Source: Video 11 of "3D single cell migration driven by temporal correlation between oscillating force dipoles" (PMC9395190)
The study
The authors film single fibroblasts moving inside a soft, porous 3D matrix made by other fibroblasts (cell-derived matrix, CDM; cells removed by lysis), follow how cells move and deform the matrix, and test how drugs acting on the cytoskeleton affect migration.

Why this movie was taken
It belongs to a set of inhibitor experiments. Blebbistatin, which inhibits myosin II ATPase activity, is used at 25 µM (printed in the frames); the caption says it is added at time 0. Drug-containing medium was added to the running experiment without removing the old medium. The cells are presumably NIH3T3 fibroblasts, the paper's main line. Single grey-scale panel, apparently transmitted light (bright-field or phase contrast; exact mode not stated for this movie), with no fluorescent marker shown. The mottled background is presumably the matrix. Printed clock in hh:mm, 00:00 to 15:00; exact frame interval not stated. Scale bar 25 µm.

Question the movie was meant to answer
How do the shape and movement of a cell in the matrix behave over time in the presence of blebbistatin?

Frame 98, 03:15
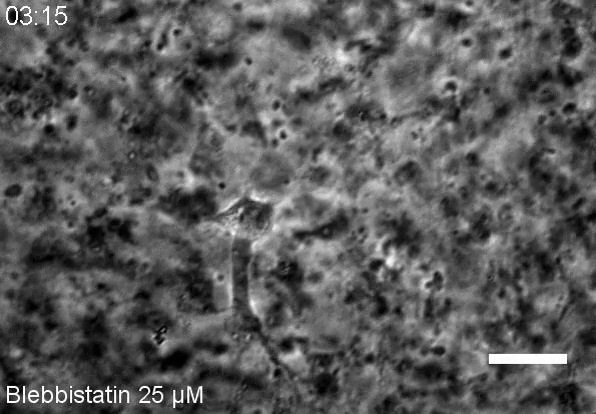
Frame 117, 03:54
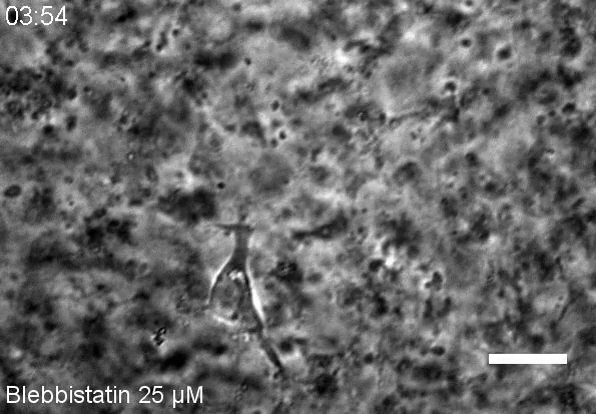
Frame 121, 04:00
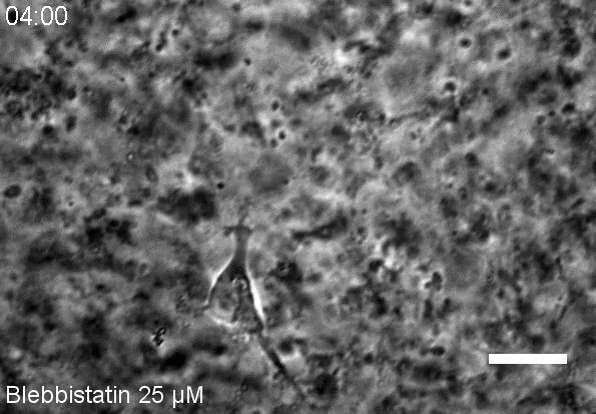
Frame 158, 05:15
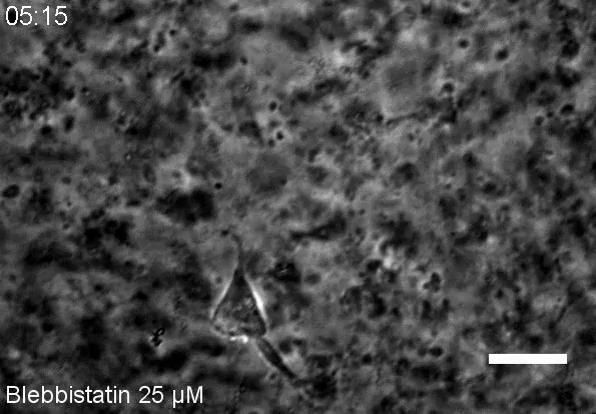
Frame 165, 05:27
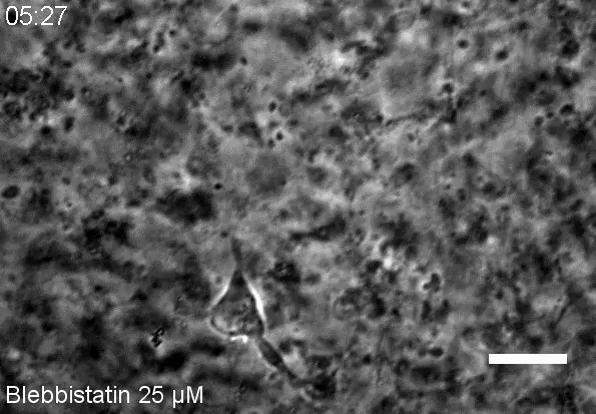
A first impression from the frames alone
The process ahead thickens before each body slip. Seen: the smooth stalk widens between about 02:36 and 03:15 while the body advances little, then the body slips in by 03:33. The next front process also thickens into a spindle at 05:36-06:24 before the body breaks through at 06:30-06:45. Inference: fluid cytoplasm probably passes the neck first and widens the path or builds a pressure difference, and the nucleus or organelle mass follows once the neck gives way. The same order occurs twice in one cell, so swelling could predict the slip. Slow flattening or focus change could mimic thickening.

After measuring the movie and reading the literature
Front arm fattens before the cell body follows
In one fibroblast treated with a myosin-blocking drug, the arm ahead of the stalled cell body about doubled in width before each of the two abrupt body jumps examined, the first time while the rear was being drawn in, but two untreated cells did not clearly show the same order.

What cannot be answered comes first. The movie has no nuclear or cytosolic label, no third dimension and no second blebbistatin cell. Whether swelling causes the slip, builds pressure or depends on the drug is untested.

What is seen holds for 2 of 2 slips examined, in one cell. A fibroblast in cell-derived matrix has a bulky granular body and a thin process ahead. After removing repeated images (one real image per 3 min), stalk width rises from 7.5-10.5 px to 14.5-15.3 px (about 2.4-3.4 to 4.6-4.9 µm) before the first slip, and the next process goes from 6.5-7.8 to 13-15 px before the second. Matrix sharpness is flat and drift small, though a static-spot width control was not clean.

Two details change the story. First, in event 1 only the front of the body is stationary. The rear edge starts moving at frames 80-87, a trailing tail disappears, and most stalk widening falls in the same interval. Rough outlines lose about 66 µm² from the body and gain about 41 µm² in the stalk. The simplest reading for this event is that contents move forward as the rear is drawn in. Second, event 2 is a slow, almost steady widening from about 04:12, with nearly constant body area and no detectable widening at the waist, which measures 10-13 px throughout. The tail shortens in steps, but local active growth is at least as likely there. Paling of the upper stalk leaves room for flattening.

Swelling as a predictor is not established. Onset-to-slip time differs, about 45 min against over 2 h. Of five other movies, none clearly repeats it. In control video 7 the stalk narrows before the body arrives. In control video 5 edges are noisy; one position of four widens early, and the main jump coincides with body entry.

The source paper does not describe this in the passages read, and its only captioned blebbistatin panel shows stills and tracks. The nearest known result is the leading-process dilation of migrating neurons, which precedes nuclear entry and repeats; that review calls it neuron-specific and notes that blebbistatin blocks nuclear movement. What is left as new is two such sequences in one drugged fibroblast. I judge it a real, single-cell new case of a known kind. The decisive test is nuclear and cytosolic volume labels in 3D in many control and blebbistatin cells, scoring slips with and without prior widening.

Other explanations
1. Active local growth or broadening of the process. For: event 2 widens steadily for over 2 h with little body shrinkage. Against: event 1 is synchronous with rear advance. About 20% for event 1, about 45% for event 2.
2. Flattening or rotation of a ribbon-like process without volume gain. For: paling at y=255; no z data. Against: spindle and lower-stalk contrast largely kept while width doubles. About 15% for either event.
3. Focus, drift or codec artefact. Against: checks, and repeated images removed. For: the static-spot null was not clean. About 5%.
4. Causal add-on to the best explanation: swelling builds a pressure difference or opens the neck and so triggers the slip. Untested; no waist trend in event 2, opposite order in video 7. About 10%.

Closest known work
Nearest, PMC5532600 (opened): review of migrating cortical neurons; a cytoplasmic dilation forms in the proximal leading process, the nucleus elongates and moves into it, and the cycle repeats. Same: order and saltatory repetition. Different: neurons; the review says this structure is not found in other migrating cell types, and reports that blebbistatin blocks nuclear forward movement. What is left as new: two such sequences in one fibroblast in blebbistatin, without proof that the nucleus is what moves.
PMC6627020 (opened): HT1080 cells stall, then accelerate by nuclear recoil in pores; passages read do not measure front-process width.
PMC7480866 (opened): model of rear-squeezing aided by a pressure gradient; simulation with active contraction.
PMC4623072 (opened): fibroblasts in 3D gels with 30 µM blebbistatin; protrusions kept, migration in collagen reduced, stuck nuclei suggested; no prior-swelling measurement in passages read.
PMC6391022 (abstract only): blebs inflate by redistribution at constant cell volume.
Nuclear-piston and retraction-induced-protrusion papers are recalled from memory; searches did not return them, so they are untested leads.

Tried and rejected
Body front wedging the stalk open in event 1: rejected, because the front stays put and widening reaches about 50 px ahead. Focus or drift as the main cause: rejected on sharpness and drift. Neck widening before entry in event 2: tested, no trend at 4 and 8 px; the 0 px reading rises late because the body lies there. My earlier statement that the waist stays clearly narrow is weakened by these numbers. Swelling as a general rule: not supported by video 7, where the same edge measure does detect later widening as the body arrives. Video 5 widths: too noisy for a verdict. Static-spot width null: changed too (for example 11.3 to 17 px), contaminated, not usable.

